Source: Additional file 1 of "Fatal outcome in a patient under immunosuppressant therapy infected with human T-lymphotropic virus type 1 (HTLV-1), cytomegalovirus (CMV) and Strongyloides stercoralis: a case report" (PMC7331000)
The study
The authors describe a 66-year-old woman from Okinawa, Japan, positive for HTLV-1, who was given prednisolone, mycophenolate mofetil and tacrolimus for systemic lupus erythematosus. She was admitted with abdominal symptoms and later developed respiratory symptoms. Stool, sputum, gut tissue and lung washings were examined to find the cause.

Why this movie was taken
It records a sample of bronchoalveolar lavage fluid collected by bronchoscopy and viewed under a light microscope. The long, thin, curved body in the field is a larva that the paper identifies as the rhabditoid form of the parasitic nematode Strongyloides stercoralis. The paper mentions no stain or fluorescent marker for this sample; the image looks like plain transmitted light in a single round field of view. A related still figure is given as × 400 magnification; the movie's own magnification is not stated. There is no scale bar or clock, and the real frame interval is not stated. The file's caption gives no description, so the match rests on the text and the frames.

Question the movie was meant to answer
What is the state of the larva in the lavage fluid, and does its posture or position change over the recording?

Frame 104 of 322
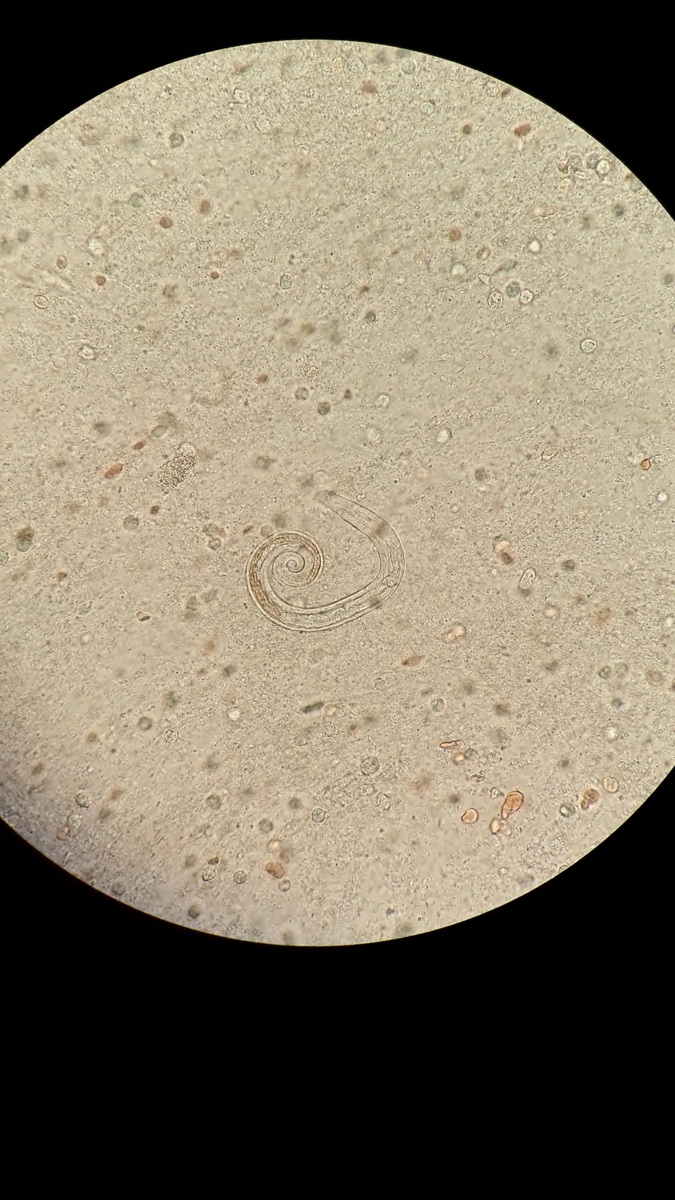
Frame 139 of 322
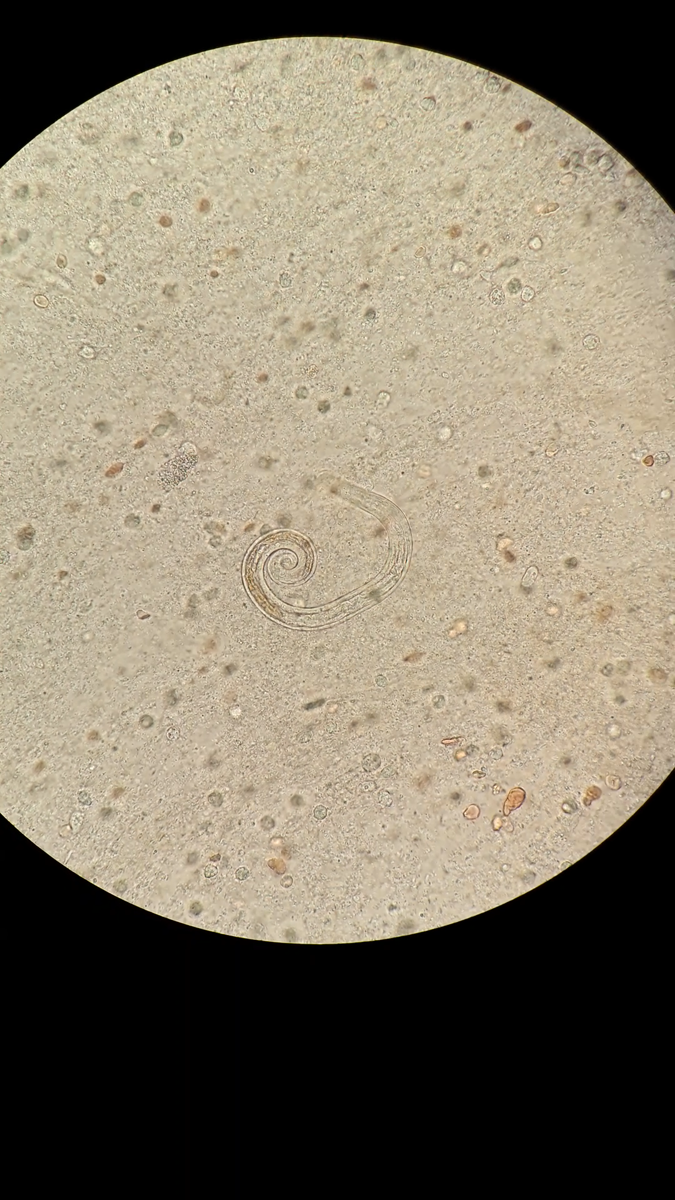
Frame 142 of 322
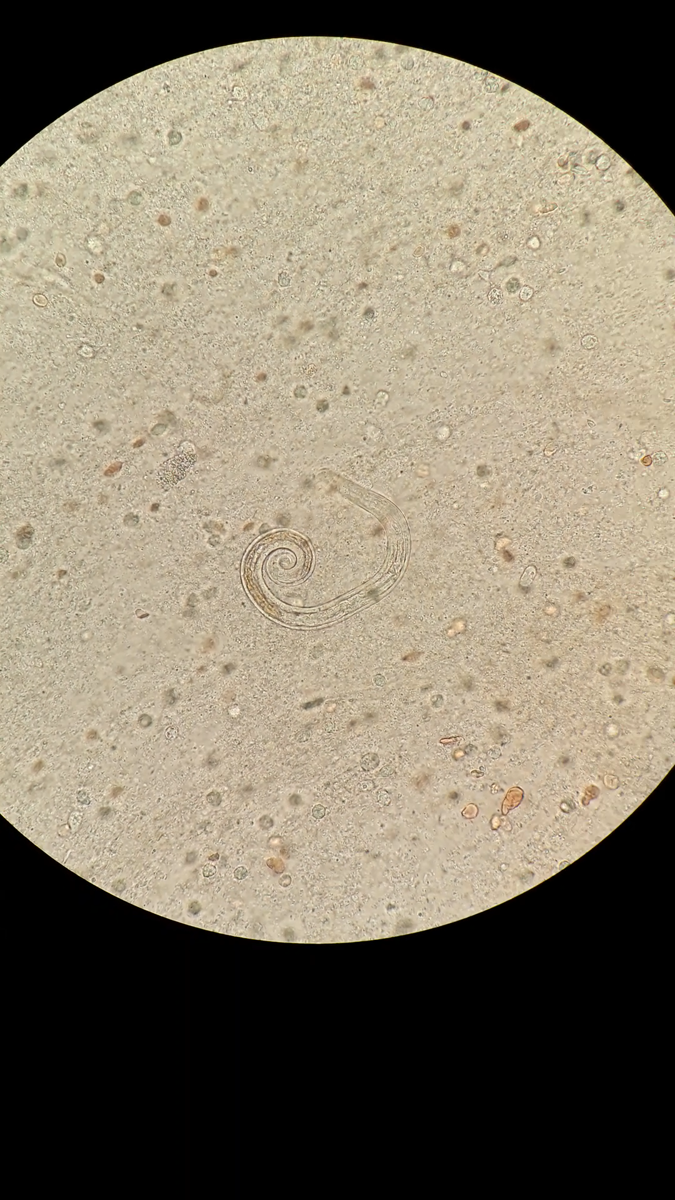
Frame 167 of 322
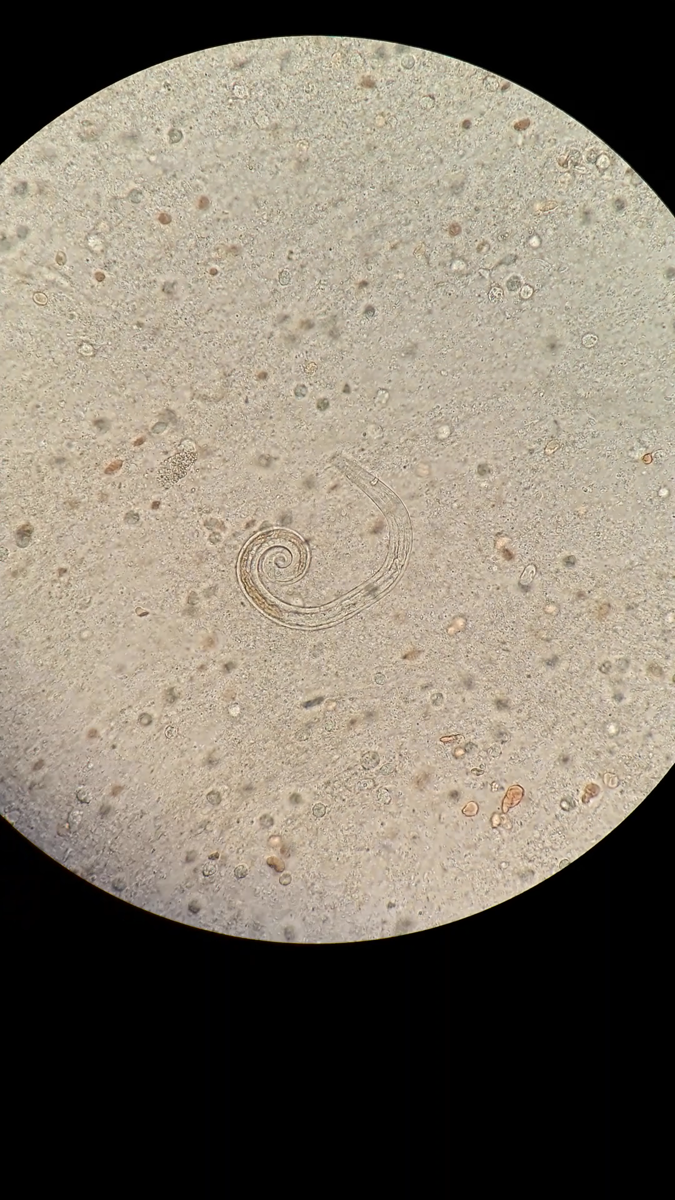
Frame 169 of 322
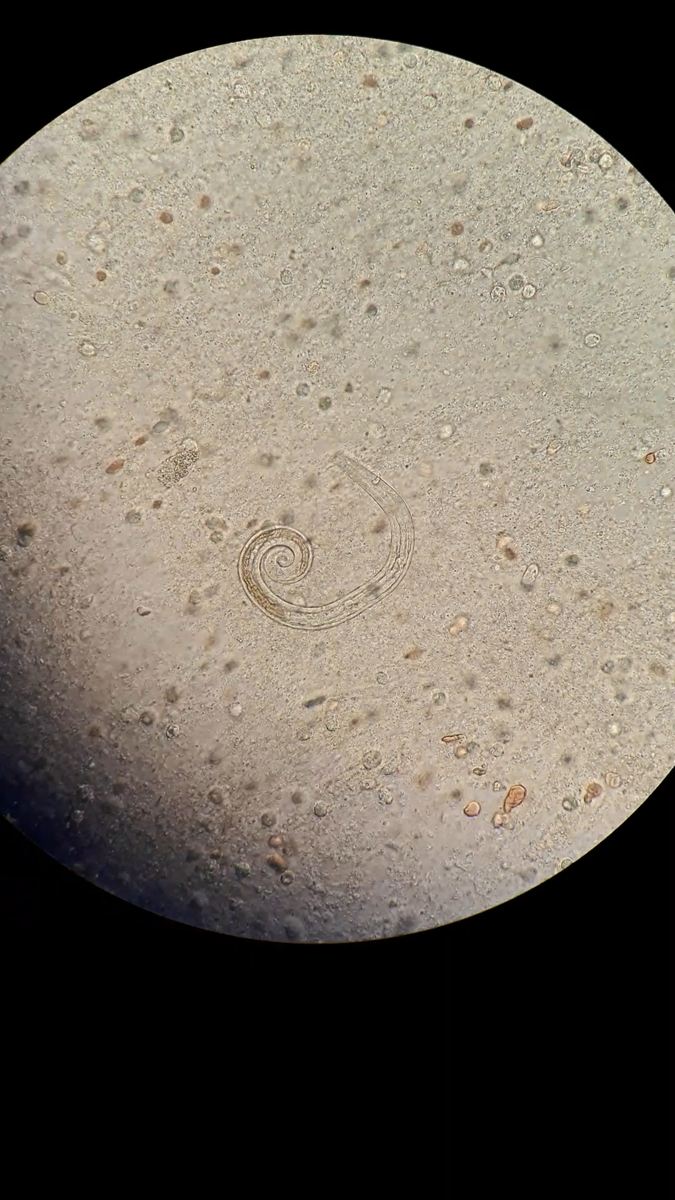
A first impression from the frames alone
The larva's proportions do not fit cleanly with the rhabditoid label. Seen: a thin tube runs from the blunt end to a probable bulb about 30% of the way along. The body is very slender (roughly 4% as wide as long), with a fine, coiled tail. Known (PMC11784425, cited in the notes): a pharynx of about 30% favours a rhabditoid larva over a filariform one, and larvae in lung washings are mostly filariform. Inference: the slenderness and the pharynx point to different stages. The larva could be a late rhabditoid or a transitional stage near a moult. If it is truly rhabditoid, its presence in lavage would raise the possibility that adult females were reproducing in the lung. Carry-over of gut larvae by aspiration or through the bronchoscope would look the same. The coil makes the length approximate and the bulb is only just resolved.

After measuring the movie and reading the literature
Lung-fluid worm fits a filariform larva better
The one worm filmed in this patient's lung fluid, labelled a "rhabditoid" larva, is thinner than that stage should be and its gut changes colour halfway along the body, as expected of the ordinary lung-migrating (filariform) stage, but its tail tip and throat are not clear enough to settle it.

The tests that would decide the stage, a resolved tail tip, mouth cavity and DNA, cannot be run on this movie. What follows is a best fit for one larva.

Strongyloides larvae come in two shapes that matter clinically. Rhabditoid larvae hatch in the gut and are stout, with a short bulbed pharynx. Filariform larvae migrate through the lungs and are thin, with a straight oesophagus reaching almost half the body. The paper calls this larva rhabditoid in one figure legend, without measurements.

I straightened the larva along its midline in five postures. It is slender in 5 of 5 traces: width 4.3-5.1% of length, or 4.0-4.75% if the coil hides 30 px. Published values are 6.9% for first-stage rhabditoid larvae, 4.1% for autoinfective third-stage and 3.7-5.2% for fourth-stage larvae. By the figure's scale bar it is about 10 um wide, also thin for rhabditoid (14-15 um). Its length by the same bar, 216-239 um, points the other way: it lies within the rhabditoid range and mostly below the filariform one.

The bulb is less secure than reported. A knot lies at 23-28% of length. It looks like a bulb around frames 94-108, where the body bends sharply, and like a narrow constriction in other postures. It could be a rhabditoid bulb or the nerve-ring constriction.

Two features were not noted by the first reader. The gut turns abruptly brown at 50-55% of body length in 5 of 5 traces, not explained by focus, and the step is visible in the paper's Fig. 2. A clear, elongated patch lies beside the brown gut at 60-72%; brown coverage drops there in 5 of 5 traces, though two traces show a second drop. If these are the oesophagus-intestine junction and the genital rudiment, they match a filariform larva (oesophagus 42-52%, rudiment at mid-intestine) better than a rhabditoid one (30%, primordium at mid-body). Those identities are inferred; hind-gut contents could also make the colour step.

So slenderness and gut layout favour a filariform larva, about 65%; length and the bulb-like knot favour a rhabditoid larva, about 27%. The first reader was right that the label fits poorly, but a transitional stage is not needed.

If filariform, this is ordinary biology: such larvae in lavage are expected in hyperinfection, and there is no call to propose egg-laying females in the lung. Rhabditoid larvae do reach lungs in immunosuppressed marmosets, so the paper's label is not impossible. The nearest paper I opened is PMC11784425; only the re-staging of this larva is new, and none of the searches turned up a paper that does it.

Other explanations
1. True rhabditoid L1/L2, the paper's label; about 27%. For: bulb-like knot near 27% after a narrow tube; length 216-239 um; tapering tail. Against: ratio 4.0-5.1% and width about 10 um against 6.9% and 14-15 um; no body seen at mid-length like a genital primordium; the gut would have to be pale in front and brown only behind. Gut contents or pigment limited to the hind gut could do that, and was not tested. The table gives only L1, so an older, longer L2 is less excluded.
2. Transition towards a moult, the first reader's idea; about 5%. For: mixed features. Against: no loose sheath or second cuticle resolved; the bright rim may be body wall or refraction.
3. Another nematode or a contaminant; about 3%. For: no PCR reported. Against: worms in the caecal biopsy (Fig. 1).
4. Measurement artefact: coil error of 30 px moves the ratio only to 4.0-4.75%, away from 6.9%. Lens focus shifts edge position by a pixel or two, also too little (inference).
First reader's lung-reproduction idea: not needed if filariform, and untested either way; no eggs or adults were reported in sputum or lavage.

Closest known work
Nearest: PMC11784425 (opened). Same: slender L3a and L4a in lavage and sputum, oesophagus near half the body, rudiment at mid-intestine, and difficulty recognising them. Differs: species DNA-confirmed and tails seen. Left as new: only that this one published larva, labelled rhabditoid, fits the filariform measurements better.
PMC12710350 (opened): L3 in lung samples not infrequent; cites rhabditiform larvae in sputum as support for development in the lung.
PMC4287166 (opened by keyword): dexamethasone-treated marmosets, trachea and lungs held on average 7.0 L1/L2 and 7.0 L3/L4, with juvenile and adult females. This counts against ruling out a rhabditoid larva.
PMC13211510 (opened by keyword): human lavage larva called filariform L3.
PMC10662333 (opened): answer text, no ratios. PMC10662341 (search listing only): L3a in tracheal aspirate.
PMC2711998 and PMC321465 not available.

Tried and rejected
- Thread-like long tail: rejected; the coil is a flat, smoothly tapering body whose whorls touch.
- Dark blobs near the pharynx as anatomy: rejected; they stay near the same place on the slide while the worm moves.
- Focus as the cause of the pale-to-brown step: rejected in 2 frames.
- Texture to separate oesophagus from intestine: failed; 19-20 (pale) against 22-25 (brown), background 13-14.
- Brown coverage as a measure of the clear patch: low at 315-345 px in 5 of 5, but not unique, with second lows in 2 of 5.
- Brown end threshold broke early at about 381 px in 2 of 5; read by eye.
- Frame differences: no duplicates, otherwise dominated by camera movement.
- Absolute length as proof: not used; it favours rhabditoid by the printed bar, whose accuracy cannot be checked.

